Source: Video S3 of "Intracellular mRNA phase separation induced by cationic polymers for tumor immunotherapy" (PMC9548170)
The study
The authors add positively charged polymers (PEI, cDex and DETA-Dex, the last two being dextran modified with amines) to mouse 4T1 breast cancer cells and to mouse tumours. They ask how these polymers interact with RNA in the cell and whether this alters gene expression and anti-tumour immunity.

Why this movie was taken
It is one of three confocal films, one per polymer; this one is DETA-Dex. The cells are presumably 4T1. The colours are not explained for the movie. Elsewhere in the paper SYTO RNAselect Green marks RNA, LysoTracker Red marks lysosomes, Cy5-labelled polymer is shown in red, and DAPI marks nuclei in fixed cells. Here green is probably RNA and blue probably a nuclear dye; whether red is lysosomes or polymer is unsure, and any grey or white signal is unexplained. Single panel, 36 frames; a red arrow is drawn on the frames. Dose, frame interval and total duration are not stated. Scale bar 5 µm.

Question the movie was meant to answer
After DETA-Dex is added, how do the labelled signals change over time, and where in the cells?

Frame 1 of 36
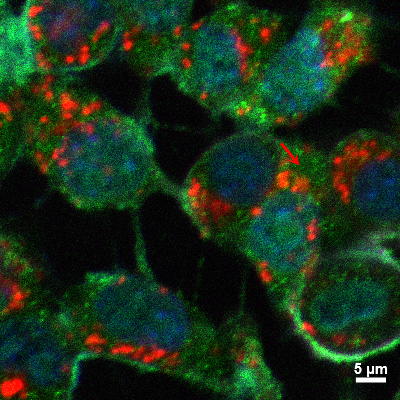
These are probably 4T1 mouse breast cancer cells, packed close together and linked by thin processes, with a large nucleus filling much of each cell. The probable RNA dye spreads through the cytoplasm as a fine grain, as expected where ribosomes and mRNA are abundant, and its haze also overlaps many nuclei. The probable nuclear dye gathers in brighter spots within several nuclei, probably the dense chromocentres typical of mouse chromatin.

The punctate signal sits in compact bodies about a micron across, often clustered against one side of a nucleus. That is where late endosomes and lysosomes usually collect, so these are either acidic organelles or polymer already held inside them; the frame cannot say which.

A fourth, unexplained signal lines some cell edges, strongest around one rounded cell and along the processes. It could be polymer bound to the negatively charged surface, or a membrane stain.

Polycations such as DETA-Dex are generally endocytosed, and any that escape into the cytosol can bind RNA through its phosphates. The film tests whether such contact rearranges RNA. At this point the cytoplasm beneath the arrow, beside a vesicle cluster, holds only diffuse, finely grained RNA signal with no obvious large condensate. A few brighter patches already exist in neighbouring cells, so not every aggregate seen later need be new.

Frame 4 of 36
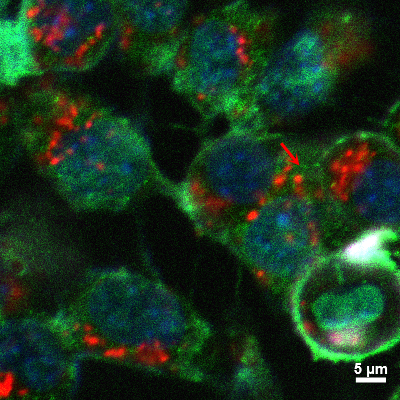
The rounded cell now appears to be gathering material at its surface far faster than its neighbours. The unexplained fourth signal and the probable RNA signal rise together, step by step, in a cap on one side and along the rim. This fits polycation binding to anionic surface glycans, perhaps holding RNA or debris there, but a loading membrane dye or bleed-through at the near-saturated cap could look the same.

Inside this cell the nucleus also brightens about twofold in the probable RNA channel while the cytoplasm stays dark; neighbouring nuclei hold steady, so the gain belongs to this cell. A pale patch forms beside its vesicles, probably fourth-label material gathering in or near endosomes. The cell may be stressed or leaky, though nothing yet shows membrane rupture.

Near the arrow, the vesicle cluster loosens into separate bodies, consistent with ordinary organelle movement, and the RNA remains diffuse. Vesicles blur or fade in several other cells as thin processes vanish, so the focal plane is shifting. That prevents reading lysosomal loss, and it may also be carrying part of an existing deposit into view.

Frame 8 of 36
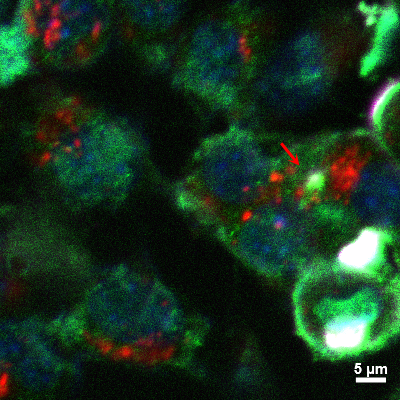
The cell beneath the arrow now concentrates probable RNA signal into one body, about 3 µm across, among its vesicles. It starts as a faint patch by frame 6, is compact by frame 7, and gains a pale core of the fourth signal by frame 8. If that signal is DETA-Dex, the sequence fits polycation meeting RNA and condensing it through charge, perhaps after leaking from an endosome. The neighbouring puncta stay separate and mostly intact, so the cell shows no general loss of vesicles, although a small local leak would be hard to see.

A surface or engulfed aggregate drifting into focus is a serious alternative: similarly bright material has appeared outside the cells, and thin processes keep fading. A body that persisted and grew here would favour condensation.

In the rounded cell, the pale patch has become a saturated mass pressed against, or overlying, a notched nucleus. A newly visible cell edge carries the same signal along its outer rim, supporting binding at the cell surface.

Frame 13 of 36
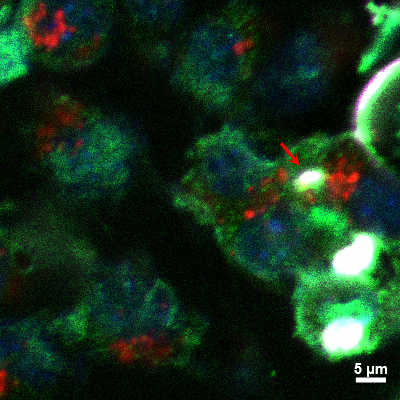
The arrowed body persists and grows, as expected if more material keeps condensing onto it. Between the same two vesicle clusters, it lengthens from about 3 to 5 µm, and growth has nearly levelled off by frame 12. The probable RNA signal came first and is saturated throughout most of the body; the fourth signal lags by about two frames, then spreads from a pale core over most of the same area, leaving a fringe where only the RNA signal shows. If the fourth signal is DETA-Dex, polymer is joining, or covering, RNA already gathered. Saturation hides which accumulates faster and exaggerates the size. Nuclei and vesicles elsewhere change little in focus over these frames, which weakens drift as an explanation, though a surface deposit or slow uptake remains possible.

Adjacent puncta survive, so the body does not depend on visible loss of the vesicle clusters. Beside the neighbouring nucleus, a second RNA-rich patch brightens steadily without visible fourth signal, perhaps an earlier stage of the same process.

The newly visible cell edge bulges inward smoothly, with dim contents and the fourth signal outermost. Swelling or blebbing is likely, but movement into view could look similar. Distant cells form no comparable bodies, so the response is uneven.

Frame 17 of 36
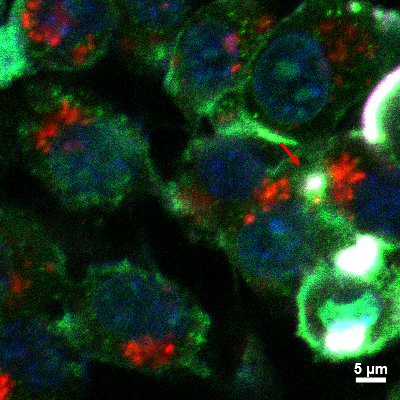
The imaged plane has shifted through the cell layer, and the sharper nuclei support the channel guesses. In the large cell above the arrow, rounded RNA-rich regions now stand out beside chromocentres, as expected for nucleoli full of ribosomal RNA. Their discrete shape suggests that cell's nuclear organisation is still largely intact. Along the lower border of this cell, a smooth RNA-bright strip appears at frame 16 and lengthens by frame 17, either material gathering at the contact or a border coming into view.

The arrowed body persists through this shift. It holds its size until about frame 16; then its saturated pale core shortens from about 3.5 to 2.5 µm and rounds up, while the RNA-labelled outline stays about 6 µm long and shows more, especially below. It could be compacting, but a tilted aggregate cut at another level is at least as likely. A small spot below it combines punctate and RNA signals, perhaps a vesicle touching the aggregate. The neighbouring RNA-rich patch dims, so it gives little support for an early condensate.

The vesicle clusters remain and look sharper, with no sign of widespread rupture. The rounded cell's RNA-bright nucleus is now a crescent against the saturated mass, consistent with compression or a dying cell.

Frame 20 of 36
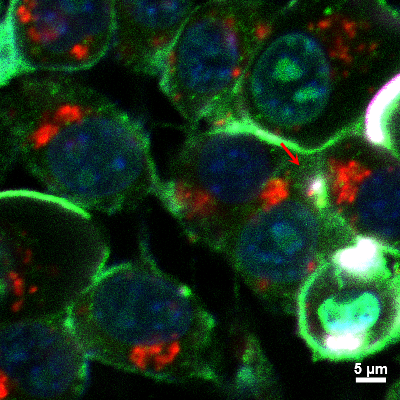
Two more cells now appear to be swelling. At lower left, one cell's ragged edge gives way to a smooth dome with a bright rim, spreading about 7 µm sideways until it meets its neighbour. Its interior dims while the vesicles stay as separate puncta, as expected if water entry through a damaged membrane dilutes the cytoplasm. A rising focal plane could contribute. The rim carries mostly the probable RNA signal, so it may be surface-bound dye or squeezed cortical cytoplasm rather than condensing RNA.

The large cell above the arrow also bows outward and darkens in its cytoplasm, while its nucleus and nucleoli brighten. Greater dye access to nuclear RNA is a likely cause, so my view that this nucleus was largely undisturbed was too reassuring: its structure persists, but the cell looks stressed.

The arrowed body narrows, losing core while its probable RNA fringe lengthens below. It is no longer growing in this plane, though reorientation could explain that.

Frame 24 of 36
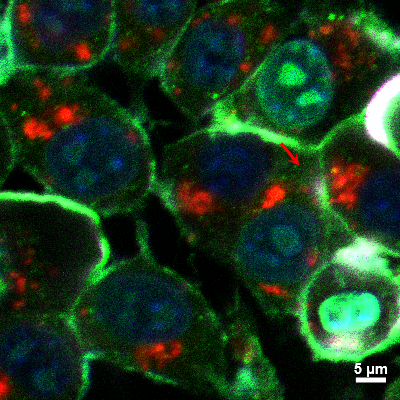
The arrowed body is now shrinking against the border between the arrowed cell and its right-hand neighbour. Its saturated core of fourth signal is gone by frame 23 and the area that signal covers halves, from about 7 to 3 µm², while the RNA-labelled fringe thins into a strip continuous with the border. What remains of the core lies just on the arrowed cell's side, so a condensate beneath the membrane and polymer with RNA trapped between or on the membranes both fit. Breakdown or dispersal could explain the loss. A slow focal shift may contribute, since deposits on the rounded cell dim and its notched nucleus fills out, but the vesicle cluster next to the body keeps nearly its full brightness.

On the domed cell, the rim gains the fourth signal up to a plateau at about frame 22, after its RNA signal had already saturated. That repeats the order seen in the arrowed body, as if the same material also builds up at a cell surface.

In the large cell above, the nucleoli brighten steadily, supporting continued dye access to nuclear RNA in a stressed cell. In the right-hand neighbour's vesicle cluster, a few RNA-bright specks overlap the puncta, perhaps RNA or dye at endosomes, but chance overlap cannot be excluded. The vesicle cluster in the cell beside the domed one begins to dim.

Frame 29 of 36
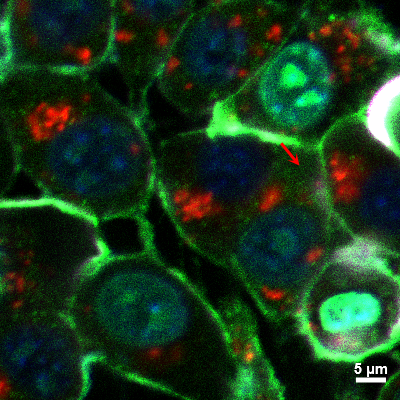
Another cell, the one below the small square gap, now seems to be losing its membrane barrier. Between frames 24 and 26 its vesicle cluster, already dimming, collapses to a blurred haze, its lower-right edge spreads outward into a smooth, RNA-labelled rim, and its cytoplasm loses about half its RNA signal. Only then, from frame 27, does its nucleus brighten in the probable RNA channel, doubling by frame 29. This fits swelling, dilution and freer dye access to nuclear RNA. If the puncta are LysoTracker, the fading could mean lost acidity; neighbouring clusters dim far less, so general bleaching is unlikely, though the rounding cell may have lifted its vesicles out of focus.

The previously domed neighbour flattens and becomes angular at its contacts, so its swelling has partly relaxed, perhaps through leakage or tension from attached cells. By contrast, the left-hand cell with a still-dim nucleus gathers its vesicles into one cluster, suggesting that its organelle transport still works.

The arrowed deposit fades to a faint smear on the arrowed cell's side of the border, with no new RNA condensate at the arrow. Its RNA signal has fallen further than the fourth signal: when the fourth signal was this weak during growth, the RNA signal was already near saturation. A simple focal shift would more likely retrace the same mixture, so RNA may be leaving or being degraded first, with polymer left behind, although another part of the aggregate may now be in view.

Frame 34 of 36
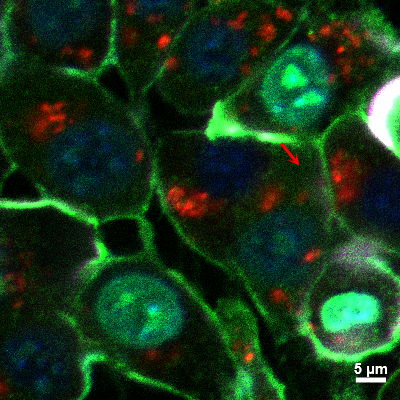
The cell below the square gap keeps taking probable RNA dye into its nucleus, consistent with a persistently leaky membrane. The signal nearly doubles through the whole nucleus, with brighter spots that are probably nucleoli, while the cell outline barely moves. Its swelling has therefore largely stopped while staining continues. A few dim vesicles remain, so their contents are not entirely lost. The large cell above the arrow changes little, as if its nuclear staining is near a plateau.

The upper-left cell now enters a similar sequence. From frame 30 its chromocentres blur, its cytoplasm darkens by about half and most of its vesicles leave view; from frame 33 its nucleus starts to gain RNA-channel signal. Dilution followed by dye entry fits, though the cell may also have shifted in depth.

The left-hand cell bulges outward by about 3 µm on its far left side, its upper-left border blurs and its vesicle cluster dims, but its nucleus stays dim. It may be at an earlier stage, since swelling came before nuclear brightening in the cell below the gap; ordinary spreading or a focus change could also explain it.

In the arrowed cell, the vesicle cluster passes through a loose ring without dispersing, so its organelles still move. The border deposit remains a faint smear, with no new RNA condensate.

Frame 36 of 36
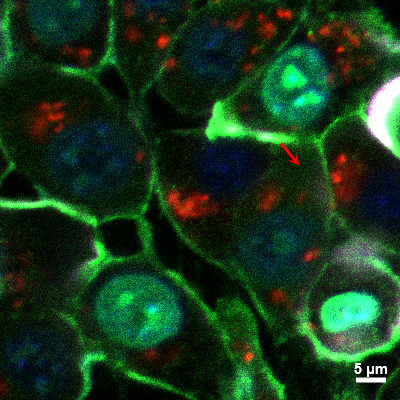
The cell below the square gap continues, slowly, to load probable RNA dye into its nucleus: the whole nucleus and its probable nucleoli brighten a little more while the outline holds. This slow filling without further swelling fits a membrane that stays leaky. The upper-left cell loads faster in proportion: its nuclear RNA-channel signal rises by about half in these two frames, much as the cell below the gap did when its own staining began. That makes dye entry in another cell likely, though it remains far dimmer. The left-hand cell's nucleus stays dim and its bulge hardly extends, so it gives no added support for imminent leakage.

Vesicles still move in less affected cells. The arrowed cell's cluster settles into a compact wedge, and its right-hand neighbour's cluster resolves into a few bright puncta over a dimmer haze, probably by rearrangement or small depth changes.

The arrowed cytoplasm ends with diffuse RNA signal and no condensate. Overall, the film shows uneven surface deposits, swelling and nuclear dye gain, plus one body beside the arrow that formed and was lost; whether that body was cytosolic polymer–RNA condensate stays open, and without an untreated control DETA-Dex cannot be assigned as the cause.

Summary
Polycations such as DETA-Dex generally bind anionic cell surfaces, enter by endocytosis and can bind RNA through its phosphates. The frame interval is unstated, so times are frame numbers. At frame 1, probable 4T1 cells hold finely grained RNA signal in the cytoplasm and clustered puncta, probably lysosomes. By frame 8, dense material with the unexplained fourth signal and probable RNA signal has built up on the rounded cell, and a smaller body lies near the arrow. That body appears at frames 6–7 with RNA signal first, reaches about 5 µm, holds until about frame 16, then shrinks to a faint smear beside a cell border by frame 27. Around frame 20 two cells swell and their cytoplasm darkens; the nucleus and nucleoli of the one above the arrow brighten. The cell below the square gap swells at frames 24–26 and its nucleus is still brightening at frame 36. The upper-left cell darkens from frame 30 and its nucleus begins to brighten at frame 33. Damaged membranes probably let water and dye enter. Several neighbours keep dim nuclei and mobile vesicle clusters. Focus shifts, strongest before frame 8 and at frames 13–18, limit comparison of intensities.

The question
The movie answers this partly. Probable RNA signal shifts from cytoplasmic grains (frame 1) toward cell edges and, in a few cells, nuclei and nucleoli (frames 20, 29, 36). The fourth signal, probably the polymer because it builds up on cell surfaces in the companion films too, concentrates in deposits at or against cell surfaces (frames 8, 20, 24); some later fade, while the right-edge cell's cap persists. The puncta stay cytoplasmic and often clustered. They are lost abruptly in the cell below the gap (frames 24–26) and dim slowly in many others afterwards. The arrowed body forms and disappears (frames 6–27), with RNA signal leading the fourth signal in and falling further on the way out. The PEI and cDex films are titled as formation and degradation of polymer–RNA droplets, and in the cDex film a round body also fades while a deposit beside it stays bright, so a transient droplet is a fair reading here. A deposit at the border is not excluded. Unidentified channels, focus shifts and no untreated control leave polymer location and cause unresolved.

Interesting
First, in the cell below the gap, puncta collapse and the cytoplasm darkens together, before the nucleus brightens; the upper-left cell repeats the order. Lysosomal damage might precede or accompany membrane leakage. I am fairly confident that nuclear brightening comes last, but not of the cause. Time-lapse stacks with a galectin-3 reporter and an impermeant DNA dye would test it.

Second, nucleoli become the brightest structures in the nucleus above the arrow. Either RNA dye gains access, or labelled polycation binds ribosomal RNA if the channel is polymer; the fourth signal stays nearly absent from these nucleoli. The brightening is clear; its meaning is open. Single-label controls, RNase treatment and nucleolin staining would separate these.

Third, RNA signal appears before the fourth signal both in the arrowed body and on the domed cell's rim, and most cells end with a continuous edge signal and a dense wedge at the corner above the arrow. Surface polymer might capture dye or RNA released by damaged cells, so some bodies that look like droplets could form outside. I am moderately sure of the order, since the RNA channel saturates early and may simply be more sensitive; the mechanism is a guess. RNase in the medium, heparin competition and a membrane marker would test it.

